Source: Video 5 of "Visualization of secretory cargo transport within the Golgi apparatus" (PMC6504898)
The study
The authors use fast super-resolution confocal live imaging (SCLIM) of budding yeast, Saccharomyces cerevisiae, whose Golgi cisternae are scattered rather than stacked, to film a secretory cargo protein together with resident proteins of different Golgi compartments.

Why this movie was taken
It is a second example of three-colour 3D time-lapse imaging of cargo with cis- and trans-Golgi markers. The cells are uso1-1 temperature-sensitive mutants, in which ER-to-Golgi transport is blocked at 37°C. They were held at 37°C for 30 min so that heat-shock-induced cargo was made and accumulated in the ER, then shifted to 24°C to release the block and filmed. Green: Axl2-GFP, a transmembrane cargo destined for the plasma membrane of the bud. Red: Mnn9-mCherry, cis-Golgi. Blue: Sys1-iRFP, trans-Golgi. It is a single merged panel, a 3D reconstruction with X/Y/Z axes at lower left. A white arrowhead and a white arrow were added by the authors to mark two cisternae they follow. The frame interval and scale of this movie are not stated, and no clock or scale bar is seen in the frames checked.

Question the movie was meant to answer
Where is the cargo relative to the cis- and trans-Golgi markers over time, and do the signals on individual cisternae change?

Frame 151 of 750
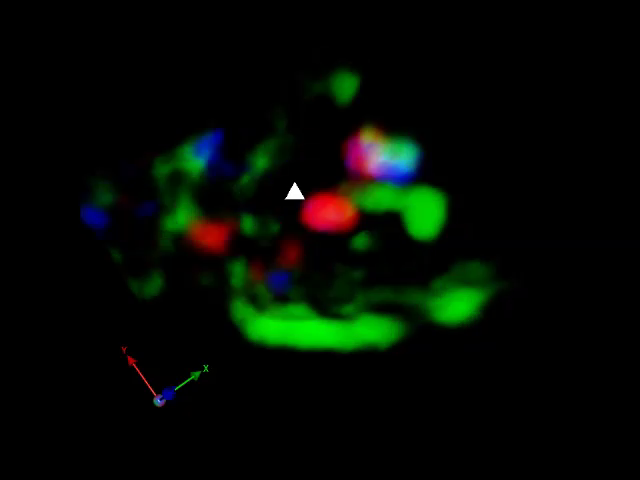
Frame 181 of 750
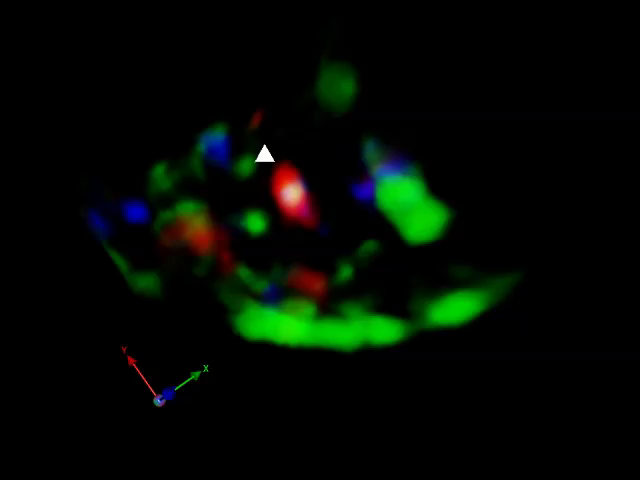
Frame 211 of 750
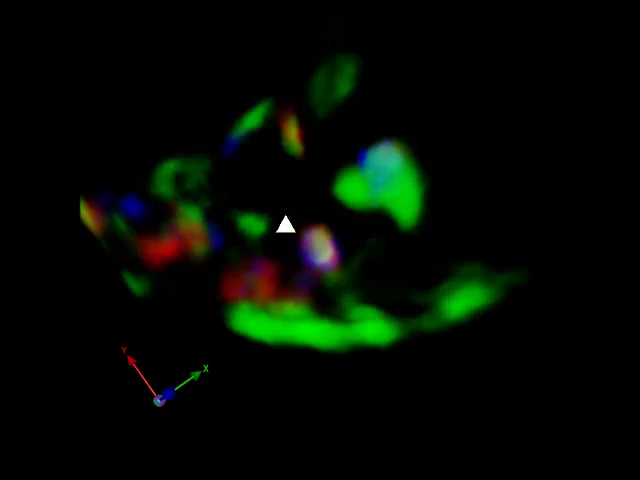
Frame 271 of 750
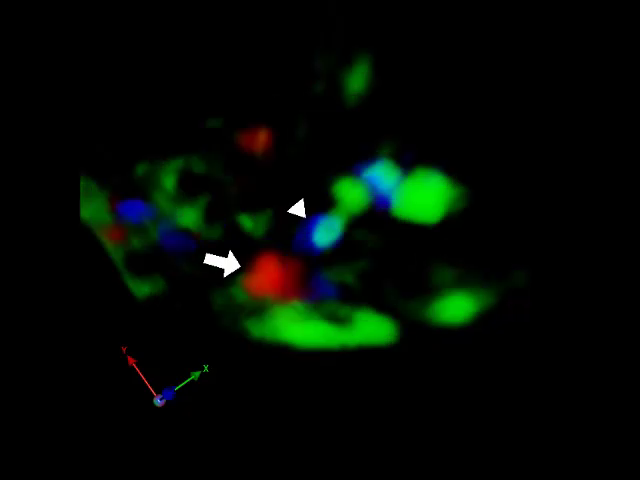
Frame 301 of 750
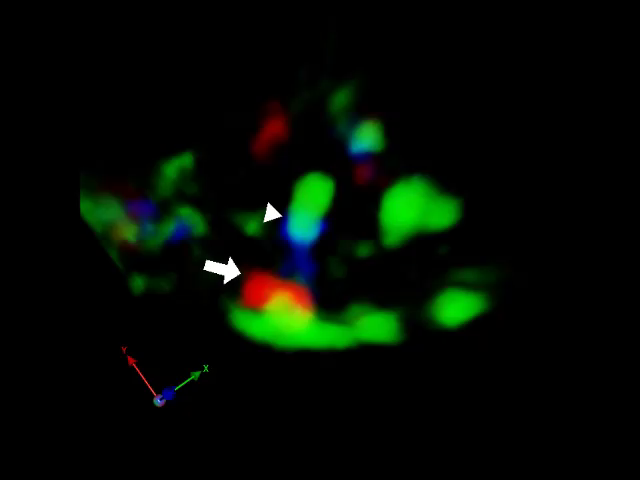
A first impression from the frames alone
Loss of cis residents from one cisterna coincides with assembly of the next cis cisterna beside it. Seen: at 181 the marked cisterna is rich in Mnn9, with only a dim Mnn9 body near the sheet. At 211 it has lost part of its Mnn9 while Mnn9 membranes on the sheet side are more extensive, and weak Sys1/Mnn9 signal lies between them. At 247 it is nearly free of Mnn9, and a compact Mnn9-rich body sits against it. That body is nearly cargo-free at 271 and overlaps Axl2 by 301. Established: maturation models require retrieval of cis residents, and COPI is the usual candidate. Inference: the retrieved Mnn9 may go to the nearest nascent cisterna, so that maturation of one cisterna helps build the next at a cargo-loading site. Migration of pre-existing Mnn9 membranes would look the same.

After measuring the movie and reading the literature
One Golgi sac fades while its neighbour grows
In one yeast cell, a Golgi sac loses its early-stage enzyme over about 20 seconds while a separate sac beside it gains some, but other bodies in the cell brighten at the same moment and four other losses show no secure matching gain, so passage between the two is not supported.

The transfer of Mnn9 between these two cisternae is not supported. The tests that could prove it, photoconversion and paired measurement in uncropped 3D stacks, cannot be run on this file, and the tests that could be run mostly came out against it.

What is seen is one pair in one cell. The arrowhead cisterna loses the cis enzyme Mnn9 (303, 145, 2, 0, 0 at frames 181-301) as it gains the trans marker Sys1. Separate Mnn9 membranes beside the Axl2-rich sheet, taken to be ER, grow (67, 192, 251, 311, 488) and overlap cargo in projection by 301. Images are held for 30 frames, so this is four intervals, about 19-22 s if the 4.8-5.6 s intervals of Figs 4 and S2 apply.

Only 181 to 211 has a loss and gain of similar size, and only at two of three thresholds: 160/146, 158/125, but 164/14 at the highest. In that interval the left, top and left-edge bodies together gain about 130, as much as the supposed recipient, and total Mnn9 rises. This argues against a preference for the nearest body. Later, 237 of the recipient's 421 units arrive after the supposed donor is empty.

Across five Mnn9 losses, a similar-sized neighbour gain appears in this one alone. In this movie the upper-right body falls 292 to 1 while the sheet-side membranes gain 33, and the arrow body's own later loss has no gaining partner. Video 4's neighbour gains about an eighth of the loss; Video 1's neighbour crosses the crop edge. Video 6 offers no countable pair. These crops are weak controls in either direction.

The best reading, by inference, is coincidence (0.82): one cisterna matures while other Mnn9 membranes, already present near the sheet, gather there. A lobed cluster at 211 is compact at 241, but fragment identity between time points was not proved. Local hand-over stays possible (0.07), as do splitting (0.05) and a display effect (0.06).

The authors already report both fates, calling the arrow body another cis cisterna that approached the ER, took cargo and matured. The nearest paper opened, PMC4758959, holds that COPI recycles early residents to younger cisternae and that directed movement lacks a known mechanism. Mnn9 can also build up on pre-existing ERGIC membranes (PMC10950332). A nearest-neighbour rule would be new relative to what I read, but remains untested. I viewed Figs 2, 4, 9, S2 and S3; Fig. 5, which enlarges the Fig. 4B cisterna, was not viewed because calls ran out.

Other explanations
1. Preferential local hand-over to the nearest young cisterna: 0.07. For: similar 181-211 amounts at two thresholds; faint Sys1 tails between the bodies at 211. Against: only 14 gained for 164 lost at threshold 100; the farther left body gains in the same interval; growth continues without a donor; 1 of 5 losses has a matching neighbour.
2. Splitting, an Mnn9-rich zone pinching off the arrowhead cisterna: 0.05. For: weak signal between the bodies at 211. Against: separate red bodies (145 and 192) at 211 and no red bridge at a sampled time; sampling at about 5 s could miss one.
3. Display or movement in depth as the whole cause: 0.06. For: total red swings widely. Against: my arrowhead trace resembles the plotted Fig. S2 No. 5 loss, read by eye as about 1.1, 0.87, 0.45, 0.15, 0. That this is the same cisterna is inferred; Fig. S2 states 20 min at 37°C, whereas the background given for this movie states 30 min, and its -11.2 s panel looks bluer than frame 211.

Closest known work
Nearest opened: PMC4758959 (passages). Same: COPI recycles early Golgi residents from older to younger cisternae. Different: marker Vrg4, no nearest-neighbour test in the passages read; it says no mechanism for directed movement has emerged and vesicles may percolate.
PMC12458367 (passages): several older-to-younger recycling pathways; no neighbour rule in what I read.
PMC5047698 (passages): COPI loss impairs maturation; no pair analysis in what I read.
PMC10950332 (passages): Mnn9 builds up on pre-existing Emp46-positive ERGIC structures, and ERGIC hug-and-kisses ER exit sites; an ordinary route for Mnn9 gain near the ER.
PMC3996532: could not be opened; known only through papers citing it.
Left as new: nothing demonstrated. A nearest-neighbour preference would be new relative to what I read, but it is untested.

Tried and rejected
Tests the transfer claim needs:
- Mass balance: run; against. Pair sum at 181-301 is 370, 337, 253, 311, 488, and total red is not conserved.
- Matching gain at several thresholds: run; fails at 100.
- Preference for the near body: run only as a comparison with other bodies; against, they gain too.
- Other losses in this movie: against, two without a matching gain. In the second maturation the arrow body falls 440, 363, 189, about 74 while the other red body goes 252, 224, about 226 in two parts, 145. Earlier that body rose while the arrow body was not falling.
- Other movies: not secure.
- Lag correlation or random-pair test: not run; 4 intervals are too few.
- Distances in 3D, photoconversion, COPI inactivation in this strain: cannot be done from this file.
Also rejected: treating repeated frames as replicates; saturation as the cause (none in red in the window).

